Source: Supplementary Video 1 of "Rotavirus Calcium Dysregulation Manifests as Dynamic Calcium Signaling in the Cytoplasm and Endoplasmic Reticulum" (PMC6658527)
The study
The authors make cell lines and human intestinal enteroids that stably express genetically encoded calcium sensors, and use long time-lapse imaging to follow calcium in individual cells during rotavirus infection.

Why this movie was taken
It is part of the basic description of infected cells. Confluent MA104 cells (African green monkey kidney) express the cytosolic calcium sensor GCaMP5G (green, brighter when cytosolic calcium rises). Left panel: mock-infected. Right panel: infected with rotavirus strain SA114F (the matching figure uses 10 infectious units per cell; the video legend does not give the dose). There is no marker for the virus itself. Widefield epifluorescence, one image every 2 min, covering 3 to 14 h post-infection. The printed clock runs from 1.0 to 12.0 hours and counts from the start of acquisition, not from infection, so add about 2 h. Scale bars 25 µm.

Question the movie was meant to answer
How does cytosolic calcium behave over time in individual mock-infected and rotavirus-infected cells?

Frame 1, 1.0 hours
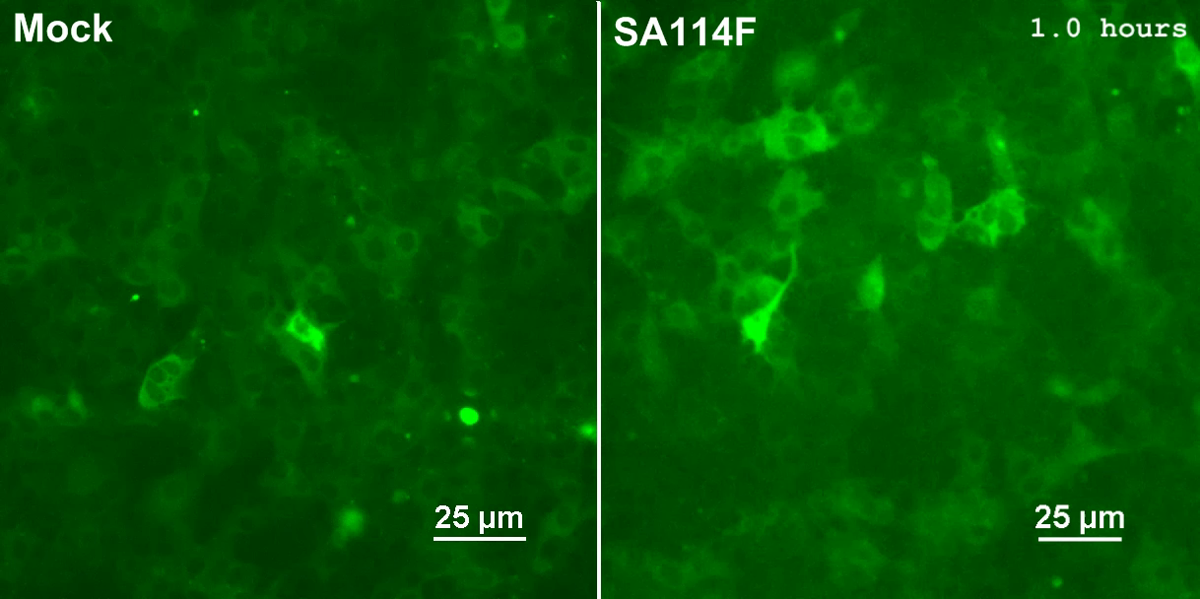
These MA104 kidney epithelial cells hold cytosolic calcium near 100 nM, against millimolar calcium outside and a loaded endoplasmic reticulum (ER). Pumps in the plasma membrane and ER export or store whatever leaks in, so a brief rise can act as a signal. GCaMP5G in the cytosol reports that balance. Rotavirus is known from other work to disturb it: its ER-resident protein NSP4 acts as a viroporin that leaks stored calcium, and the emptied ER triggers store-operated entry through the plasma membrane. The movie asks how that disturbance unfolds in single cells, as a steady climb or as discrete signals.

At about 3 h post-infection, most cells in both monolayers appear to be near rest, with dim cytoplasm around darker nuclei from which the sensor is largely excluded. A few cells are brighter in both cultures, including one compact mock cell and, in the infected culture, a spindly cell with a long process and a broad cell with two dark, nucleus-like areas. The infected field has more of them, but one frame cannot separate high calcium from high sensor expression, and the virus is unmarked. NSP4 is probably only beginning to accumulate, so I would not yet credit this difference to infection; changes within each cell will be the test.

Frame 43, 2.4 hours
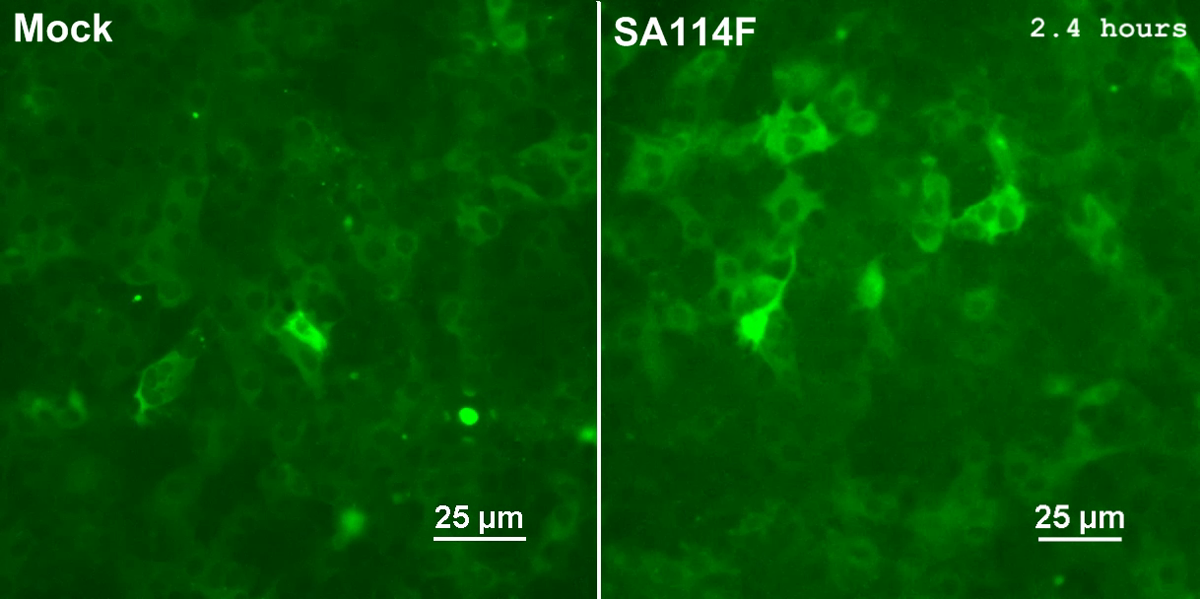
Baseline calcium still holds in both monolayers from about 3 to 4.4 h post-infection, but a few infected cells already fire brief pulses. An oval cell at the centre of the field saturates the sensor for one frame at clock 1.0 h, again at 2.0 h, and more weakly at 1.8 h. A cell low in the field does the same at 1.1 and 2.1 h. Each is back to its usual level 2 minutes later, so pumps clear the load quickly. Mock cells give no clear whole-cell flare in this interval.

No cell shows a clear, sustained rise. The cells that were bright at the start, including the compact mock cell and the infected spindly and broad cells, are largely the ones that are bright now. Such stable ranking over more than an hour fits differences in sensor expression, although a steadily raised baseline in a few cells is not excluded. Cells in both cultures also reshape modestly: the oval mock cell draws out at one end, so such movement need not mean infection.

NSP4 is probably just being made. These first pulses could be an early leak, but spontaneous release in cells that express the sensor strongly would look the same.

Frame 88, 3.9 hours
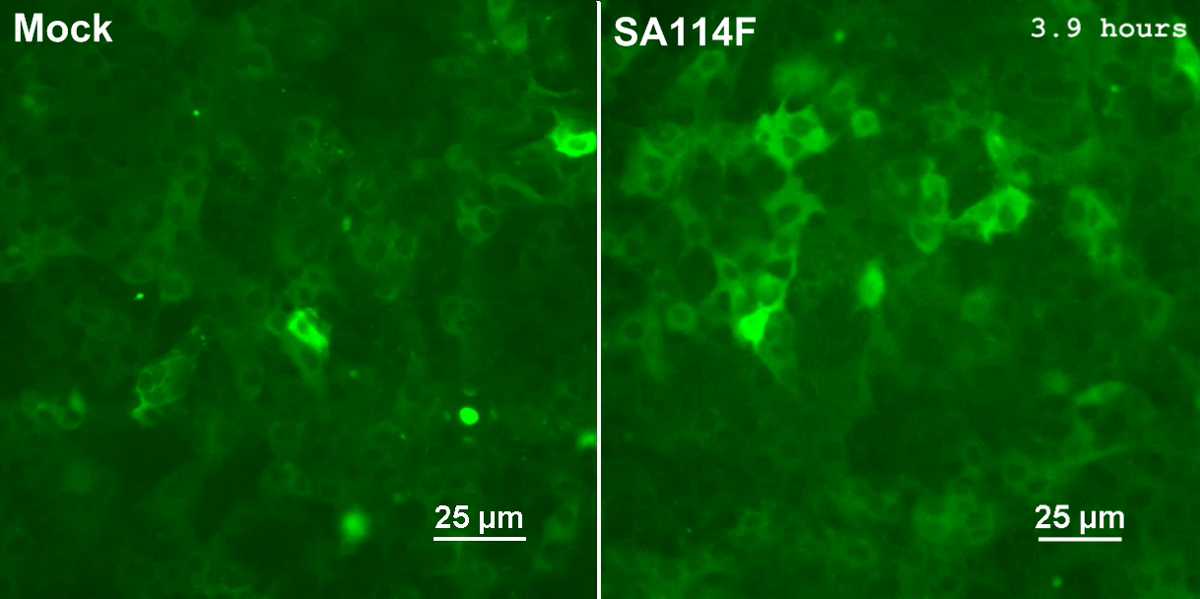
Individual cells release discrete calcium pulses over a steady baseline, far more often in the infected monolayer: about 28 local flares from clock 2.4 to 3.9 h, against 3 in mock. Almost all occupy a single frame, so calcium rises and clears within 4 minutes, too quick for changing sensor expression. Some infected cells already repeat. The central oval cell fires at 2.9 and 3.1 h, a cell in the spindly cell's group at 2.6, 2.8 and 3.0 h, and a cell low in the field at 2.5 and 2.6 h. NSP4 leaking ER calcium and drawing in store-operated entry could drive such repeats at about 4.5 to 6 h post-infection, but the virus is unmarked and the oval cell was already pulsing at 3 h.

The mock monolayer warns against assuming infection. Two touching cells light together at 2.4 h, a small cluster lights at 2.5 h, and a cell at the edge, dim 2 minutes earlier, is among the brightest at 3.9 h. These are probably spontaneous releases, some of them shared with a neighbour. One flare therefore does not identify infection; frequency and repetition per cell will. The persistently bright cells keep their ranking, again favouring high expression.

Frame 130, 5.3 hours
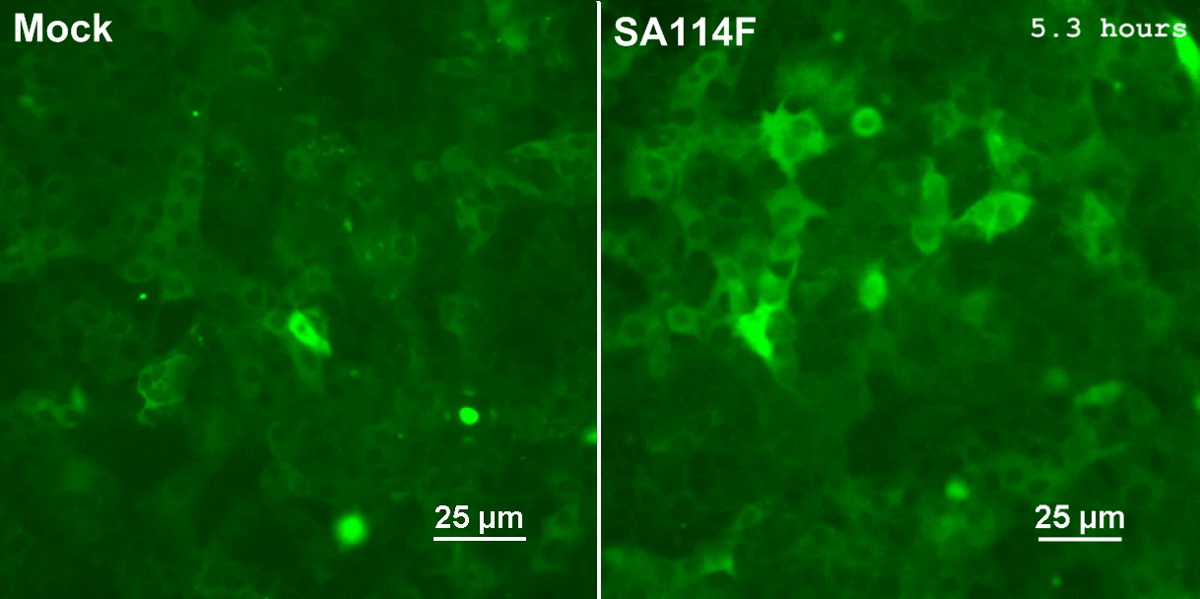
Infected cells now fire calcium pulses one after another at scattered sites, while mock cells fire only rarely. Around 6 to 7 h post-infection, a cell below the broad cell flares at clock 4.6 h and is dim by 4.8 h. Another, below the spindly cell, lights at 5.0 h, and cells at the lower edge are active from about 4.8 h onward. The central oval cell fires repeatedly, at 4.6, 5.0 and 5.1 h, and a cell low in the field that pulsed earlier fires again at 5.3 h. Most pulses last one or two frames, so pumps still clear each load within minutes.

The sites do not form an advancing front, so many cells probably trigger independently, as expected if NSP4 accumulates at different rates. At 5.1 h, however, touching cells in the lower corner flare together for one frame, the first clear sign of a shared signal in the infected culture.

The mock edge cell was dim again 2 minutes after its flare, and a different mock cell gives one brief pulse at 4.3 h.

A small round infected cell gains brightness gradually, by a rising baseline or by rounding up. The spindly cell's lower end also brightens, from reshaping or a neighbour's signal.

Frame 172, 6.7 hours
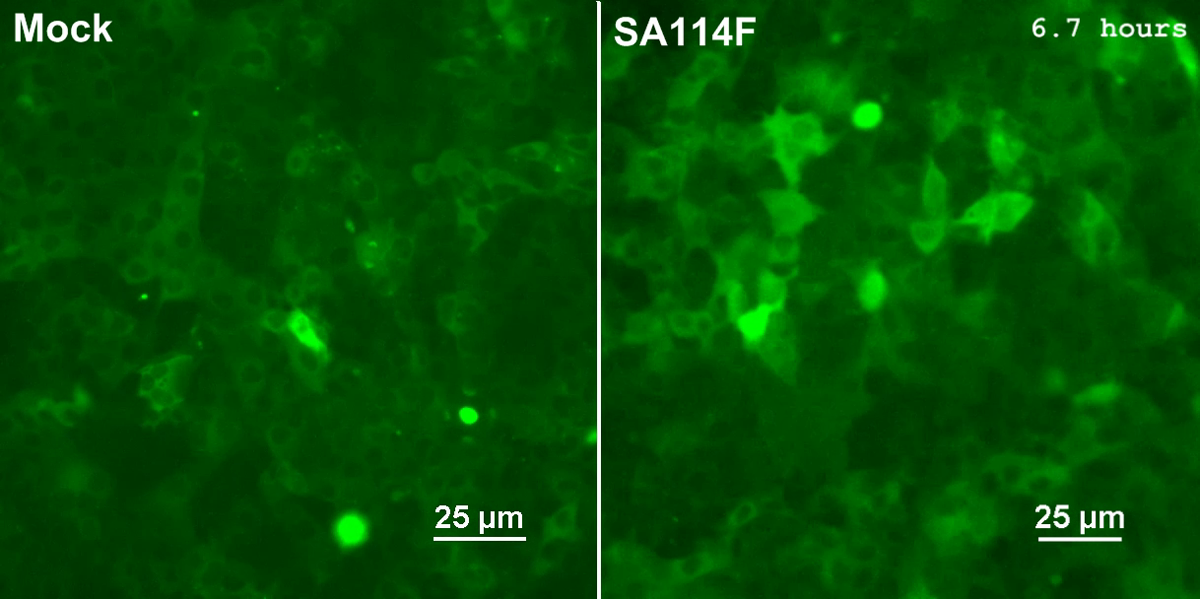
Infected cells now recruit their neighbours into group flares, at about 7.3 to 8.7 h post-infection. From clock 6.0 h, whole patches of touching cells saturate the sensor together for about one frame: beside the far edge at 6.0 h, around the spindly cell at 6.2 h, in the lower far corner at 6.3 h, and above the central oval cell at 6.5 h. At 6.6 h patches across the lower half flare at once, covering roughly a seventh of the field. Between flares most of these cells are dim, so the load is cleared within minutes.

Such clusters weaken my suggestion that every cell triggers independently. In other work, rotavirus-infected cells release ADP, which acts on P2Y1 receptors and makes neighbours release ER calcium (PMC10790754), although spread is not resolved here. Single cells also keep firing: a lower-edge cell, active at 5.3 h and dim by 5.5 h, brightens again by 6.2 h and flares with adjacent cells at 6.4 h. Renewed release needs a refilled ER or fresh entry from outside.

The small round cell differs, filling in its dark centre by 6.2 h and staying bright. Sustained high calcium or rounding could explain that. In mock, a cell touching the compact bright cell flares with its neighbours for one frame at 6.5 h.

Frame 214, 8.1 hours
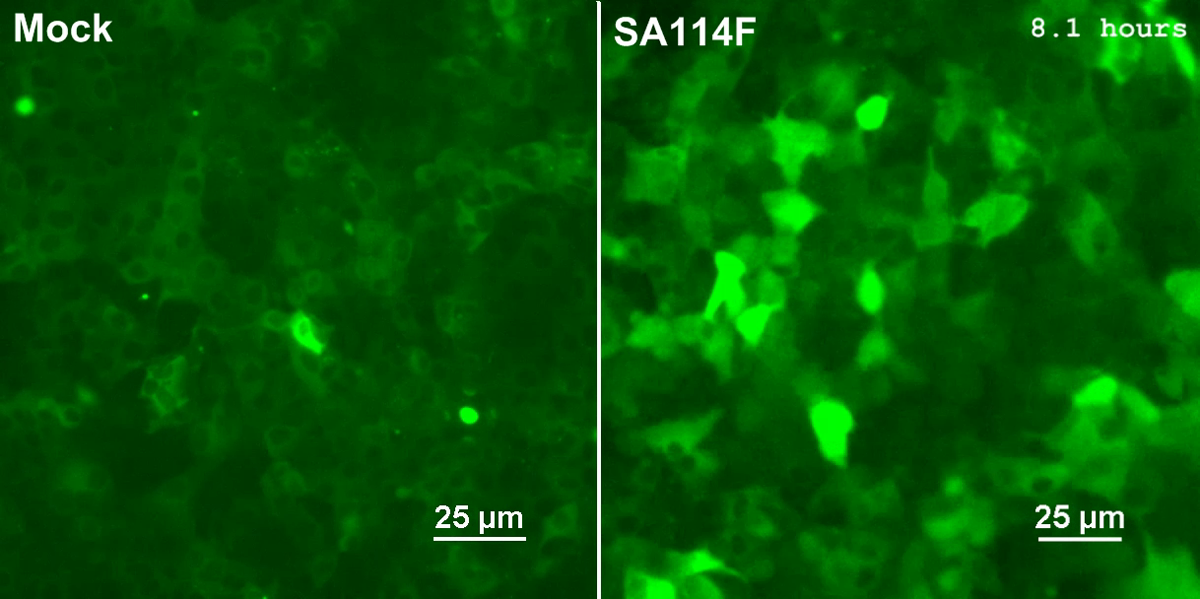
Infected cells now pulse repeatedly and recruit much more of the monolayer, about 8.7 to 10.1 h post-infection. A wedge-shaped cell below the broad cell gives a clear repeat: it flares at clock 6.9 h, is dim by 7.4 h, flares again at 7.8 h and has cleared by 8.1 h. A cell near the lower edge peaks at 7.1 h, falls and fires again at 7.6 h. Such recovery and refiring strengthens the case that the ER refills between releases, so its stores are not simply draining once, although repeated entry from outside would look similar.

Group flares grow. At 7.2 h, and again at 7.7 h, one connected patch spans nearly a third of the field and has mostly cleared by the next frames, which fits ADP signalling without showing its spread.

The central oval cell differs. Its level between pulses climbs until, by about 7.7 h, it no longer leaves saturation. Probably its baseline is raised, though contraction and merging pulses could contribute.

One mock cell pulses for a single frame at 7.0 h; the others attached to the monolayer remain quiet. The round bodies that vanish or appear there are probably loose cells, not calcium signals.

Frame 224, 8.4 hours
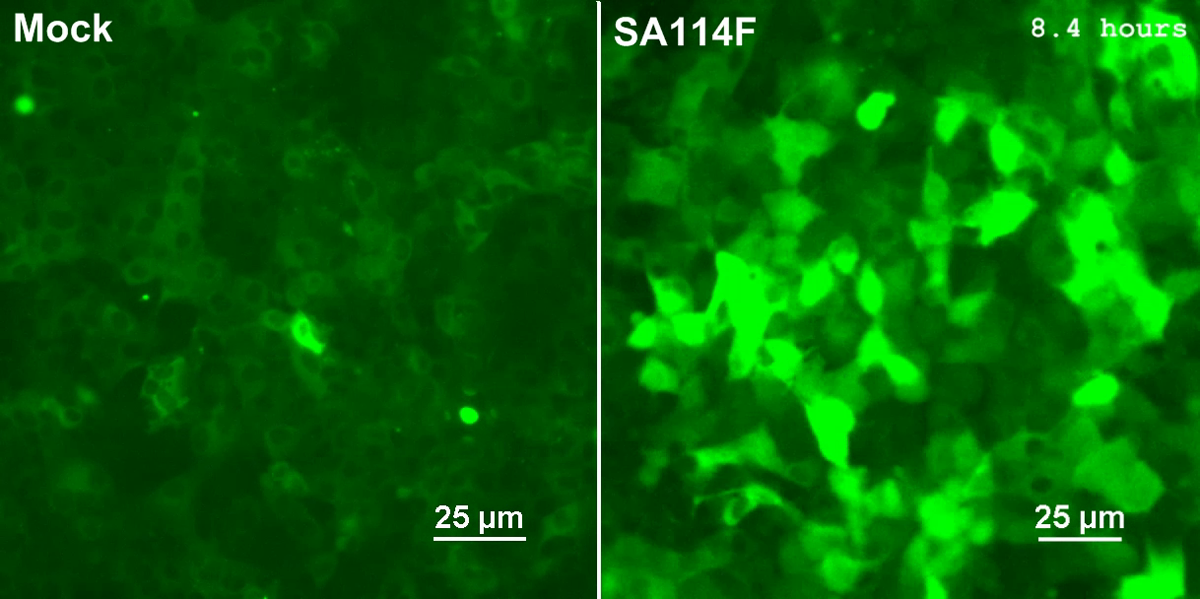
Infected cells now fire every few minutes and in whole groups, at about 10.1 to 10.4 h post-infection. A large, wedge-shaped cell below the centre is high at the start, falls to its resting level for one frame at clock 8.1 h and again at 8.2 h, and is high from 8.3 h. The leaf-shaped cell beside the one with a long process also cycles repeatedly. Clearing within 2 minutes is only an upper limit: in a companion recording of infected cells at 7 h post-infection, taken every 1.5 s, pulses last about 10 s and recur about every 1.5 minutes. Pumps therefore still work while NSP4 probably keeps triggering release and entry, and many pulses fall between these frames.

Neighbours rise together. A cluster around the leaf-shaped cell and a group on the opposite side light in the same frame; the first spreads over more cells 2 minutes later as the second fades, and the far edge and the lower edge follow. By 8.4 h cells in nearly every part of the field are high at once, the widest flare so far. ADP from infected cells exciting neighbours within seconds would give this, though gap-junction coupling could do the same. Calcium in a few compact cells appears to stay high throughout. The mock monolayer stays quiet.

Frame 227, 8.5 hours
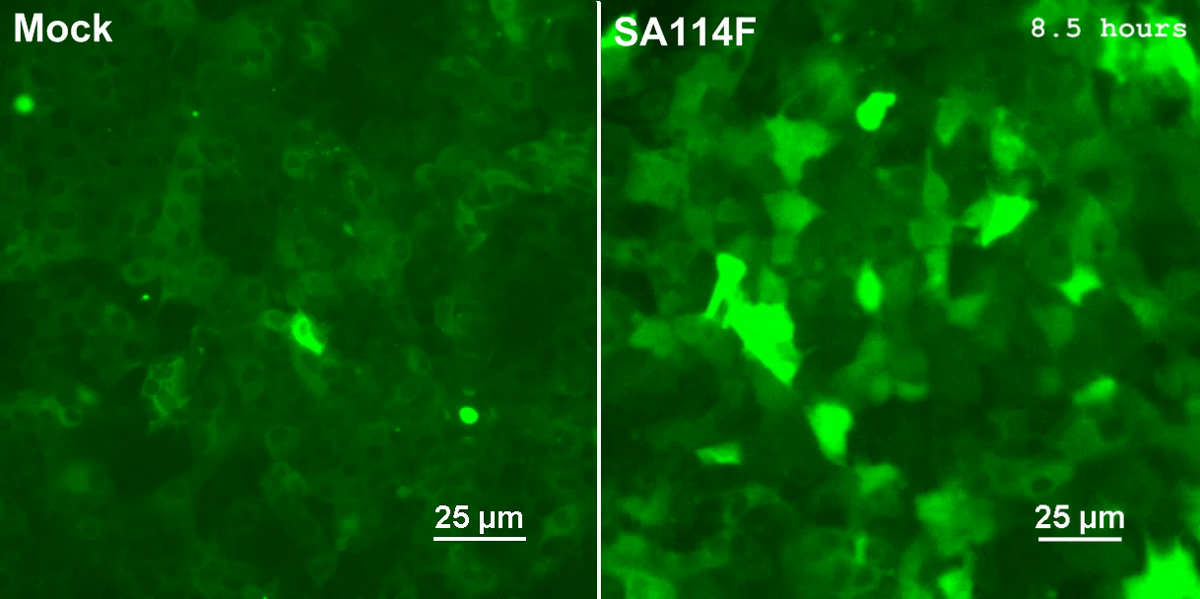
Calcium signals now pass through neighbouring groups of infected cells in sequence and clear within minutes, at about 10.5 h post-infection. Beside the far edge, a group is high at first. Two minutes later its lower cells fade while a cell above strengthens, then a broad cluster around that cell flares intensely and is almost dim by clock 8.5 h. This stepwise shift is the best hint so far of cell-to-cell spread, probably by released ADP acting on neighbours' receptors and ER stores. Independent NSP4-driven pulses close in time could look similar, and 2 min sampling misses the path itself.

Lower down, a compact cell stays high until a neighbour joins it for one frame, then both fall. Fewer infected cells are high at the end, showing that most can still clear calcium. A few compact cells and part of the leaf-shaped cell's group remain bright throughout, by sustained calcium or refiring between frames. Mock cells show no such group flare.

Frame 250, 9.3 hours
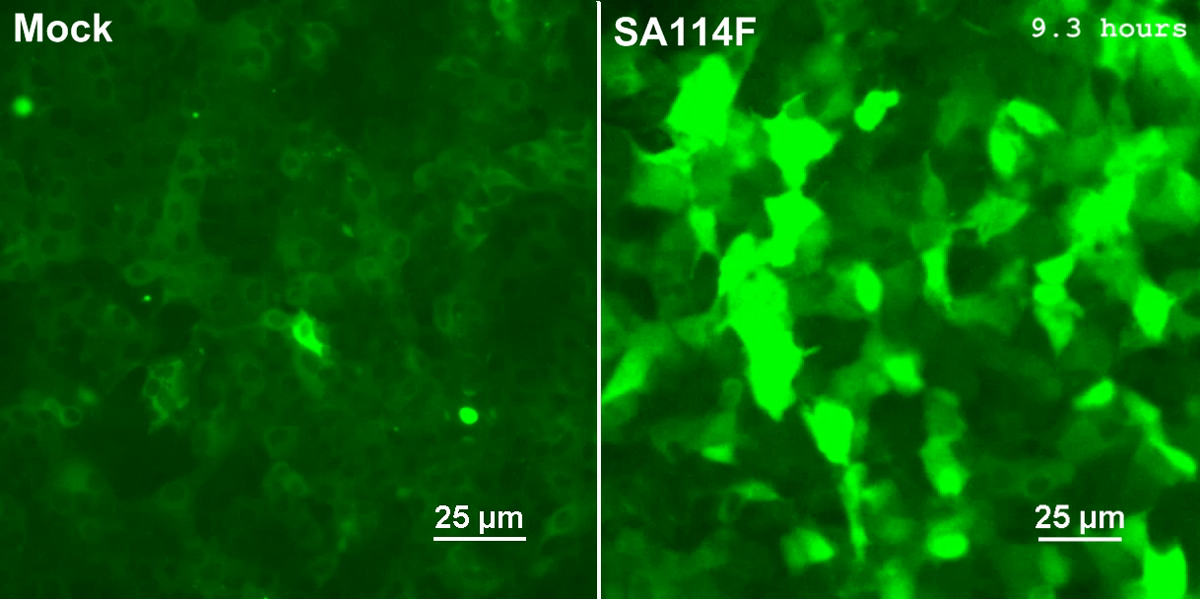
Calcium signalling in the infected monolayer now involves most cells, with some no longer seen to recover, at about 10.5 to 11.3 h post-infection. The large wedge-shaped cell below the centre makes its last small dip near clock 8.6 h and then stays saturated, as the central oval cell already does. A cell just below the wedge still pulses: it flares at 8.6 h, weakens, and is high again at 8.9 and 9.1 h before fading by 9.3 h. Its ER is probably reloaded within minutes by store-operated entry, then discharged again.

A second, tilted oval cell, below and to one side of the central one, changes behaviour. Having pulsed and recovered until then, it saturates by 8.7 h and is high in every later frame. NSP4-driven leak and entry may be starting to outpace its pumps, although refiring between frames or rounding could look similar; saturation would also hide pulses.

Groups still rise together. Cells around the wedge flare at 8.8 h and clear by 8.9 h, and a lower cluster fires at 8.9, 9.0 and 9.1 h, falling between. Both fit ADP signalling without proving it.

Single mock cells pulse at 8.9, 9.1 and 9.2 h, and several rise weakly together at 9.1 h. Shared signals therefore occur without virus; their size and repetition set the infected culture apart.

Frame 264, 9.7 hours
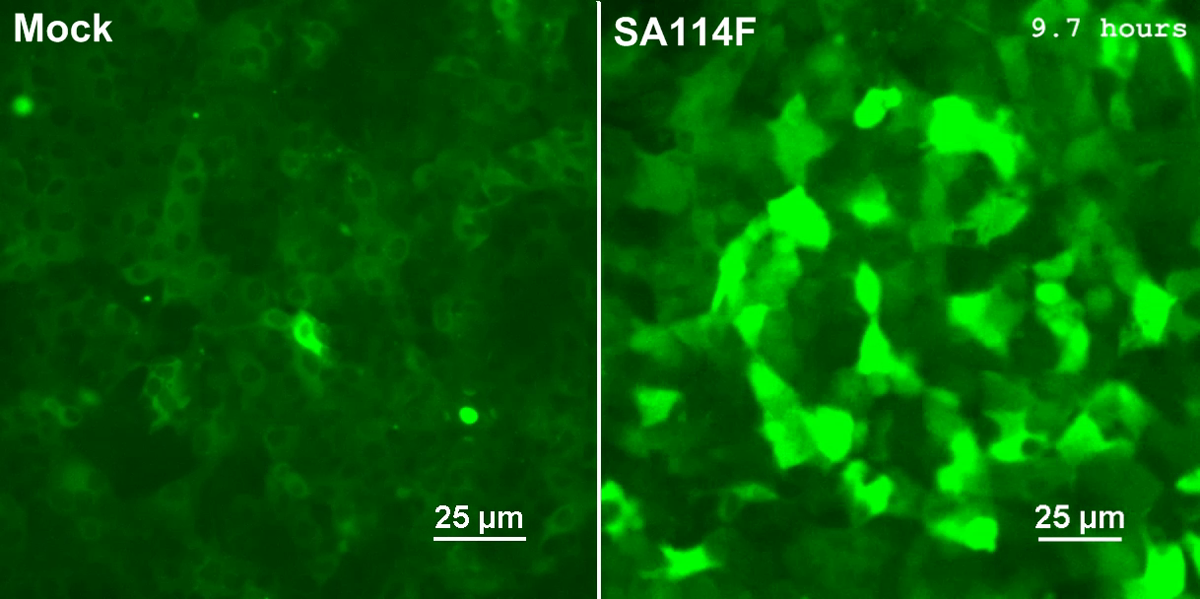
Infected cells now split into two behaviours, at about 11.3 to 11.7 h post-infection: most still pulse and recover, while a minority hold calcium high. In the leaf-shaped cell's group, a broad flare at clock 9.3 h breaks up within minutes into a few high cells, then a second group flare appears just before 9.7 h and has largely cleared by 9.7 h. The two flares overlap but cover different cells, which fits a signal such as ADP reaching whichever neighbours have recovered, though independent NSP4-driven pulses could also overlap. On the opposite side, an adjoining pair flares at 9.5 to 9.6 h and fades as cells above it light.

The central oval cell, the tilted oval cell below it and the large wedge-shaped cell stay high in every frame, without obvious further rounding. This strengthens the case that NSP4-driven leak and entry are outpacing their pumps, though saturation could still hide pulses. The triangular cell between the two ovals does not belong with them: it varies throughout and drops nearly to rest at 9.6 h. Mock cells remain quiet, their one bright cell unchanged.

